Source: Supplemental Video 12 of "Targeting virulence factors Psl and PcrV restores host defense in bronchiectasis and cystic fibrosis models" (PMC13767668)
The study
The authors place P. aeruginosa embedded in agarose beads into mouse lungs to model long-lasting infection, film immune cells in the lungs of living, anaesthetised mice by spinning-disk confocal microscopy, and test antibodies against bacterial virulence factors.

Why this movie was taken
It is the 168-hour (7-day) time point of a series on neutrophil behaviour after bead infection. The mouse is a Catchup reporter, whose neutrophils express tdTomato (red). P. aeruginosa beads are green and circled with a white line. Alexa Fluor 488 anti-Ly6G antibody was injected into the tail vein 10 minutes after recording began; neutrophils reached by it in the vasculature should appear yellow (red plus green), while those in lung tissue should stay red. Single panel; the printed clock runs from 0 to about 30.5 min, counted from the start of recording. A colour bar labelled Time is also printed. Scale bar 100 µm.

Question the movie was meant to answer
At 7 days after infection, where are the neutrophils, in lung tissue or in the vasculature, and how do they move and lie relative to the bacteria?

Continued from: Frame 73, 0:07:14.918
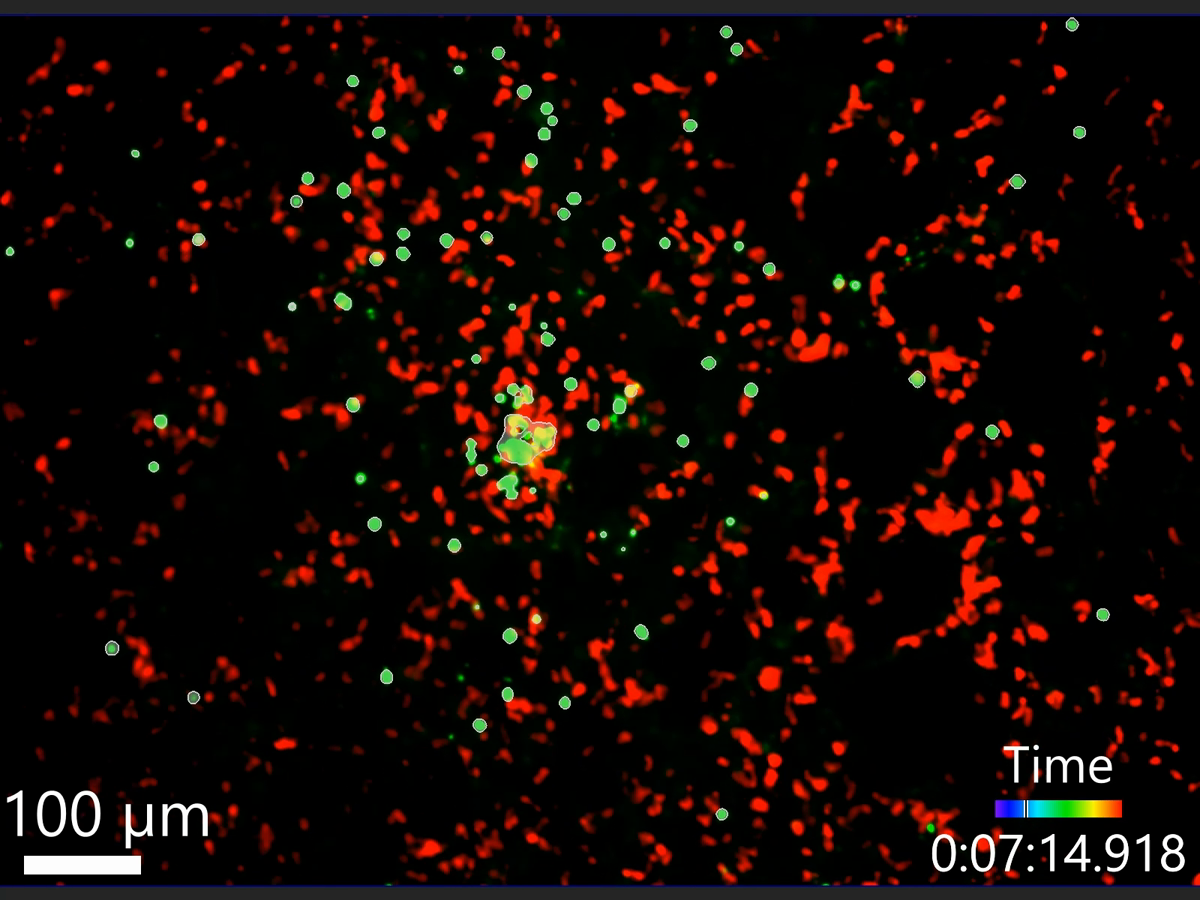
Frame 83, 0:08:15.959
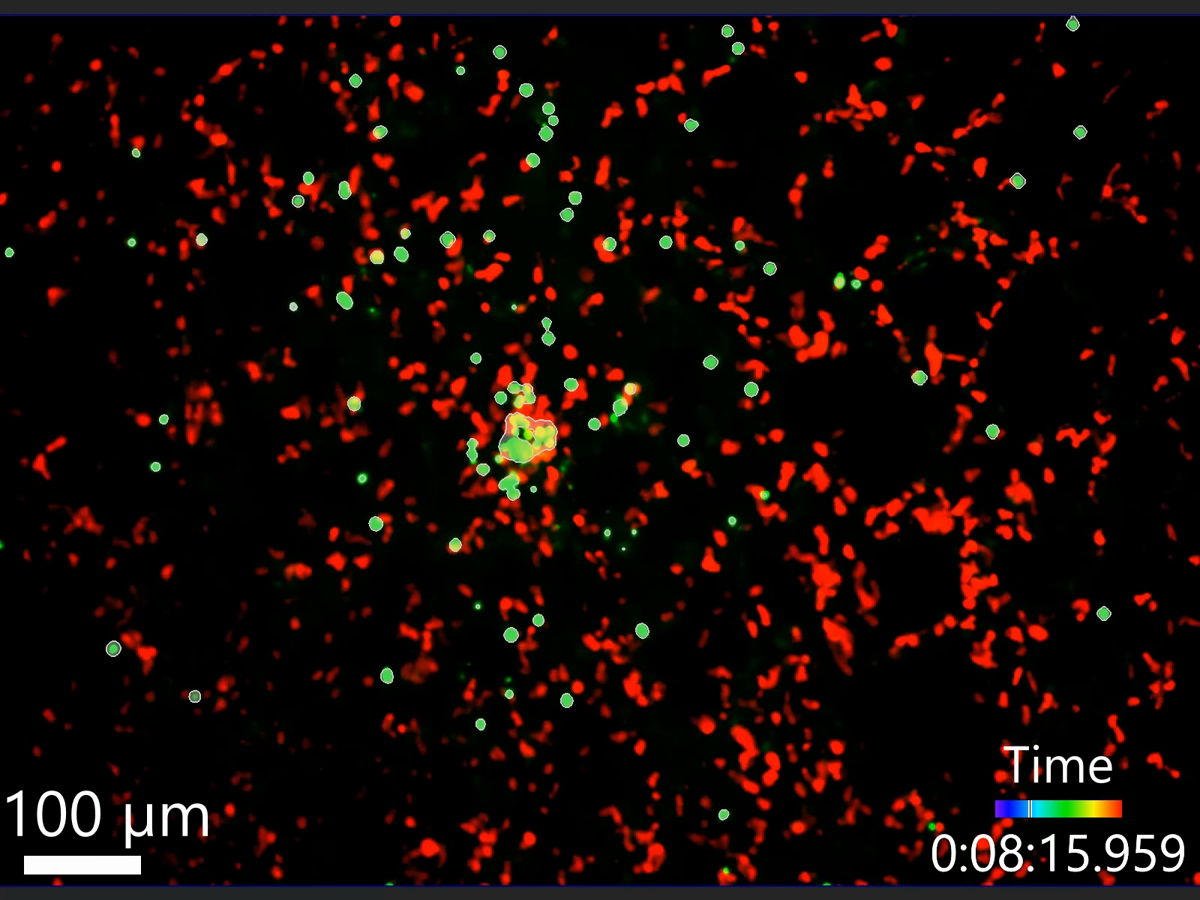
Septal neutrophils refill a site they had just left. The column beside the lower airspace, reduced to separate clumps at 7:14, becomes a beaded file by 7:30, then loosens, and dense clumps occupy the same stretch at 8:15. Repeated crowding in one place as cells rearrange suggests a narrow or adhesive capillary segment that catches passing cells. The arc opposite keeps its course. By contrast, the clump under the upper airspace is much reduced by 7:30, and a file along the far septum comes and goes. A compact, curved group at the near edge of the large airspace, toward the cluster, holds its place as it has since the first image, so adherent or tissue neutrophils remain possible there.

At the main cluster, the double signal spreads across more of the bacteria in one image around 8:00, then retreats by 8:15. Such a brief change suggests neutrophils shifting over the surface, or a focus change, more than new uptake. The denser cells above it thin again, so that was not sustained recruitment. The satellite focus keeps its neutrophil overlap, while two other foci lose theirs.

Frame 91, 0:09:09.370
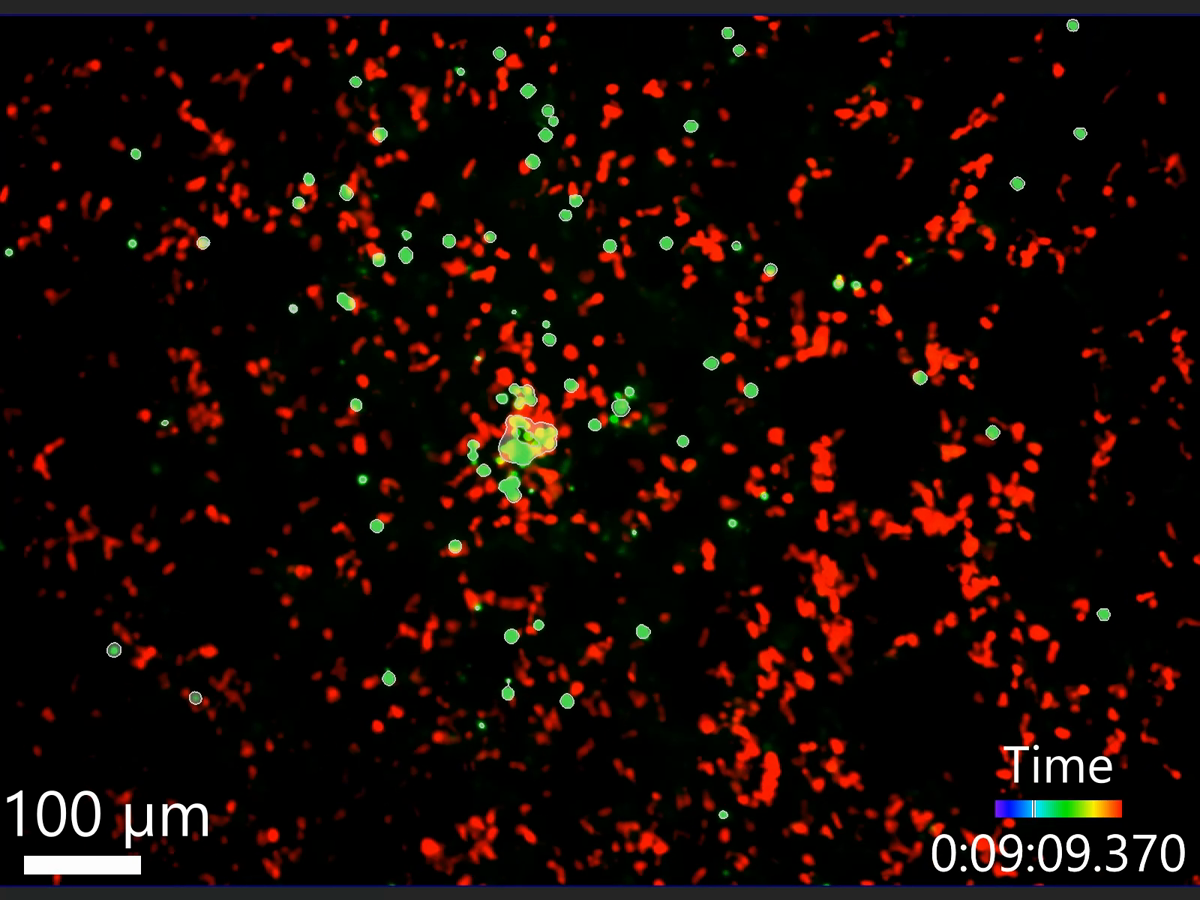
Neutrophils keep queuing in the septa at sites that shift, while the retained sites hold. Along the near side of the upper airspace, tdTomato cells form a loose slanting file by 8:38, and a compact upright column stands there at 9:09. Below, near the lower airspace, scattered cells draw into a curved group by about 9:01 that is still dense at the end. Such rapid assembly fits cells catching behind one another in capillaries, although a focus shift could contribute. The lower column, the arc opposite it and the compact curved group persist, so local trapping or adhesion remains plausible.

The satellite focus beside the main cluster loses its neutrophil overlap between 8:23 and 8:46, leaving bacterial signal with faint tdTomato alongside. This weakens my earlier reading of stable contact or uptake: the neutrophil probably detached or moved out of focus. At the main cluster, collar and double signal persist without net growth. These are still pre-antibody data, so compartment remains unresolved.

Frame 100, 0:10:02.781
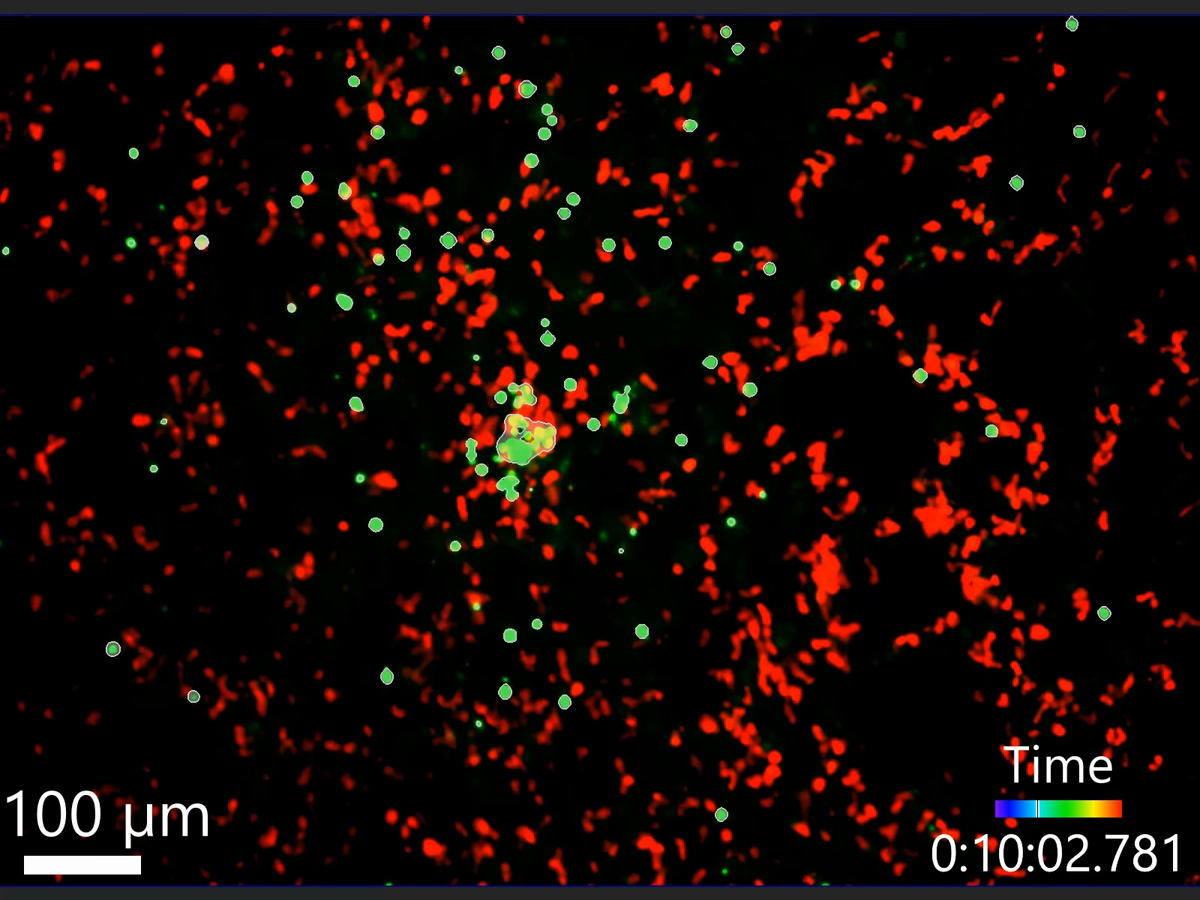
Neutrophils continue to pass through some septa and collect in others, and antibody labelling has not visibly begun. At 10:02, just after the planned injection time, septal neutrophils still carry tdTomato alone. This says nothing yet about compartment, because anti-Ly6G needs time to circulate and bind.

Above and to one side of the main bacterial cluster, a compact neutrophil group holds until about 9:32, then disperses. On the other side, more cells gather late in the interval. Near the lower airspace, the column packs densely again while the arc opposite loosens into separate clumps around its fixed core, consistent with capillary crowding that shifts between segments.

The main cluster keeps its collar and double signal without net growth. Beside it, a rounded bacterial focus and its small neighbour share one outline by 9:55, but the bodies inside keep their places, so the outline was redrawn and the bacteria did not visibly move. A neutrophil overlaps the rounded body only briefly just before this.

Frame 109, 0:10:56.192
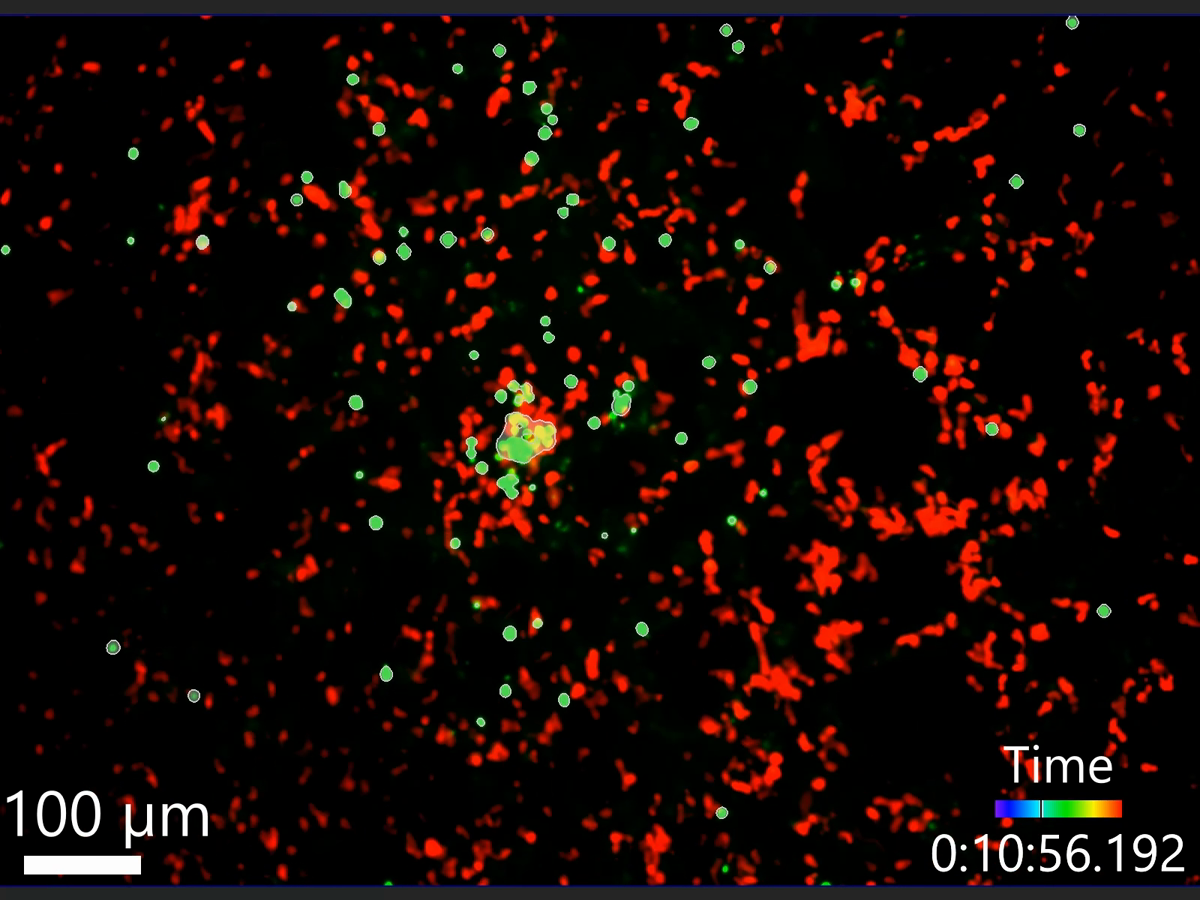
Neutrophils now fill the septum between the two large airspaces, while anti-Ly6G labelling is still not apparent. What was a compact tdTomato clump there at 10:02 broadens by 10:10 and is a long, nearly continuous band by 10:33 that lasts to 10:56. An upright column on the large airspace's near side becomes a slanted group over the same period. This fits capillary crowding moving between neighbouring segments, although a focus shift could add to it. The compact curved group nearby stays put.

Neutrophil signal has also crept up across the lung: tdTomato covers about 15% more area than at the start. The collar within 75 µm of the cluster has gained about 20%, so the rise is general, with little sign of selective homing to the bacteria. More neutrophils pausing in the vessels would explain it, as could a slow focus change.

Septal cells remain tdTomato-only almost a minute after the planned injection. Intravenous antibody usually reaches lung vessels quickly, but the exact injection time and the signal needed to see binding are unknown, so this does not yet place them in tissue. The main cluster's double signal persists.

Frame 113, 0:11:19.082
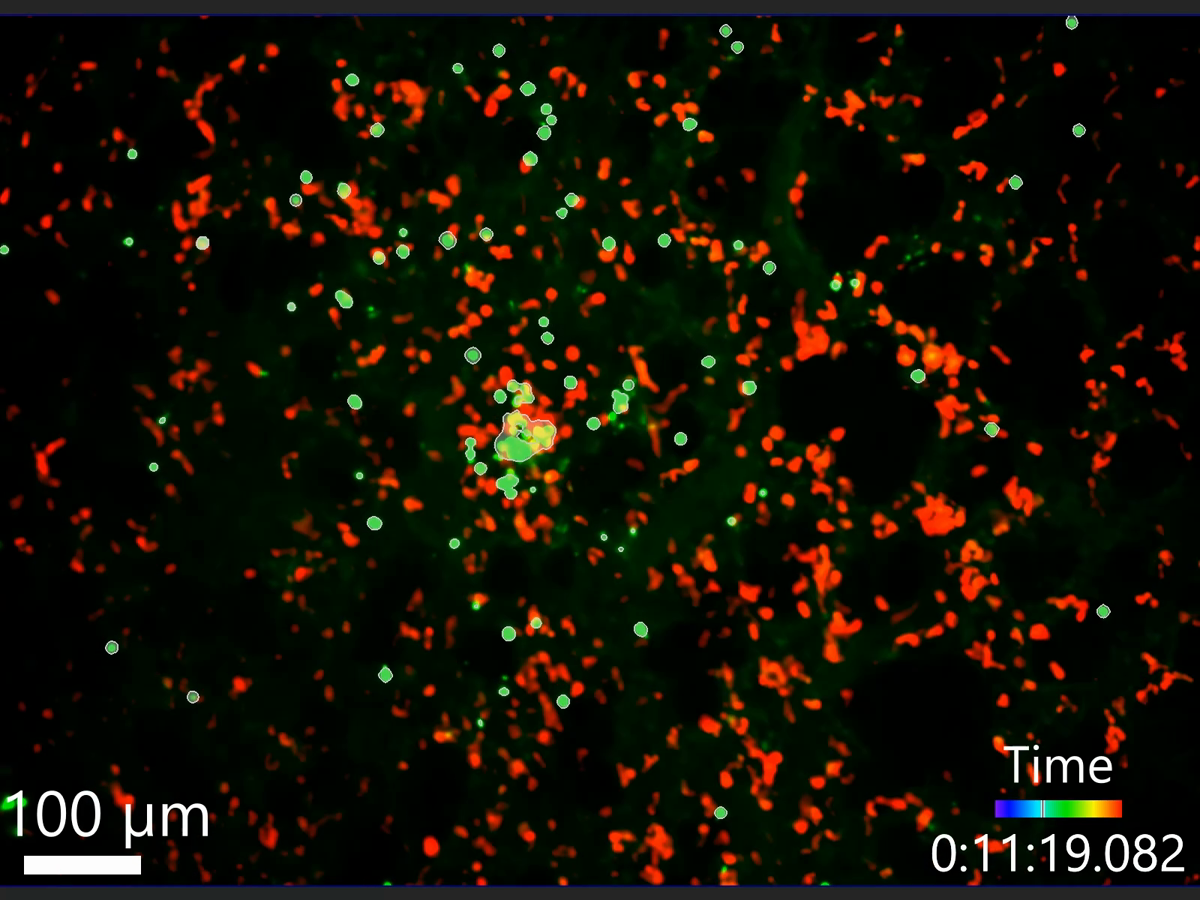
Anti-Ly6G has now reached the lung circulation. By 11:03 a diffuse Alexa 488 haze spreads between the airspaces, and a curved band beside the uppermost airspace is brightest, probably a larger vessel carrying the antibody bolus. That band dims by 11:11-11:19 while fainter signal remains around it, consistent with the first pass mixing into circulating blood. The large rounded gaps stay dark, supporting their reading as airspaces. Haze also fills the lung around the main bacterial cluster, so that region is perfused.

Neutrophils take on a mixed signal in the same image as the haze, including clumps that have not moved since the start. So sudden and general a change is better explained by fluorescent plasma above and below the cells than by antibody already bound. A clump in the septum between the two upper airspaces gains a double-positive core by 11:11 and may be an early exception. The lack of label at 10:56 reflected antibody not yet arriving, not tissue residence.

As the antibody arrives, tdTomato area falls by about 9% in one image, more than in any earlier step, while the long-held clumps keep their size. The long septal band breaks into separate clumps by 11:11. The injected bolus may have dislodged loosely held neutrophils, though a brief focus change could contribute.

The main cluster's double signal predates the antibody, so it still cannot assign those neutrophils to a compartment.

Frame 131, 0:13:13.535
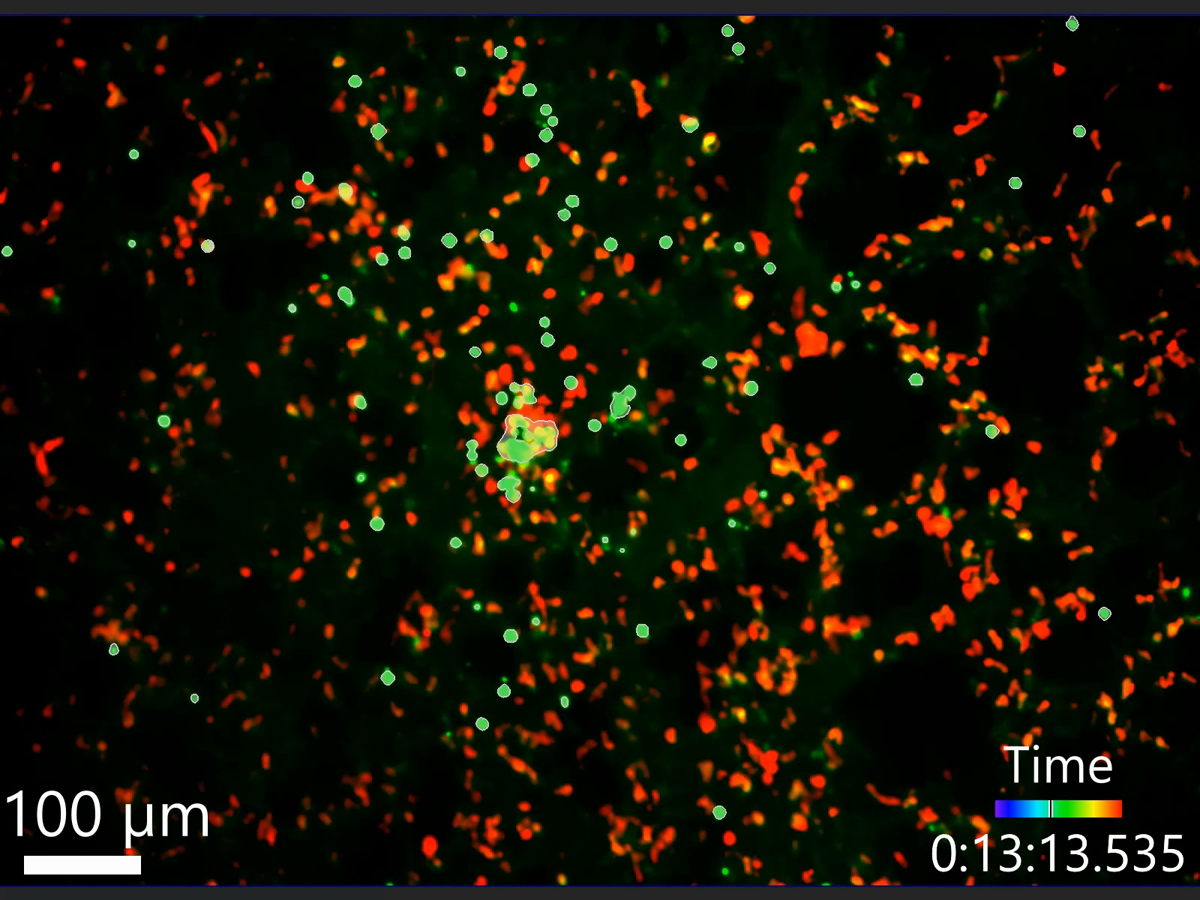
Anti-Ly6G is now building up on circulating neutrophils, showing that many of the septal cells are intravascular. At 11:19 most still look tdTomato-dominated. Mixed signal becomes common by about 12:12 and is stronger at 12:50-13:13: strongly double-positive area rises from about 3% to 13% of the neutrophil area, while the diffuse plasma haze brightens by less than a tenth. That fits antibody accumulating on cell surfaces, and the labelled cells include chains along the airspaces that keep rearranging.

Labelling is uneven. Many neutrophils in the collar touching the main bacterial cluster remain tdTomato-dominated, as do the compact group at the edge of the large airspace and the dense core of the arc between the airspaces, both in place since the start, while labelled cells change around them. These are the best candidates so far for tissue neutrophils, though poorly perfused capillaries or slow binding could also explain them after only two minutes. The collar does not grow.

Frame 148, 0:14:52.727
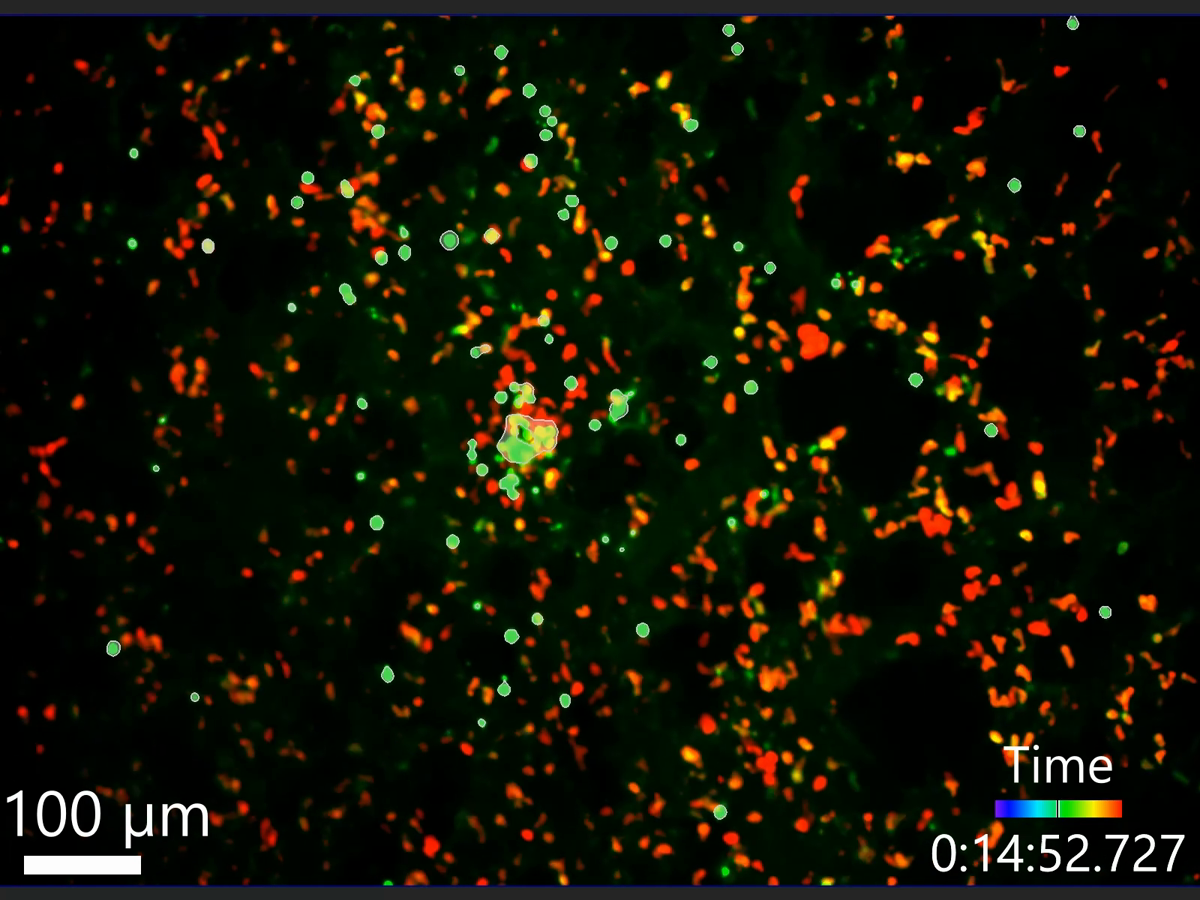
Circulating neutrophils keep gaining anti-Ly6G, and the split between labelled and unlabelled cells sharpens. Strongly double-positive cells are more common by 13:59-14:52, scattered among the septal capillaries, while the background haze does not brighten to match. Cells that change places gain label through the interval, whereas those that stay put gain none, which supports antibody binding to intravascular cells. The crowd between the large airspaces thins and rearranges, as expected of cells moving through vessels, but leaves its dense core behind, still tdTomato-dominated.

The compact group at the airspace edge also stays put and tdTomato-dominated, as do many collar neutrophils around the main cluster. Nearly four minutes after antibody arrival, the tissue interpretation is stronger, though poor perfusion remains possible. Many mobile-region cells are still only weakly labelled, so low label alone does not prove tissue residence.

Small Alexa 488-channel patches without tdTomato have become common among septal neutrophils, covering about four times the pre-antibody area. They could be antibody-coated fragments or aggregates, or cells that moved between channel exposures. The collar shows no net growth, and the main cluster's double signal persists.

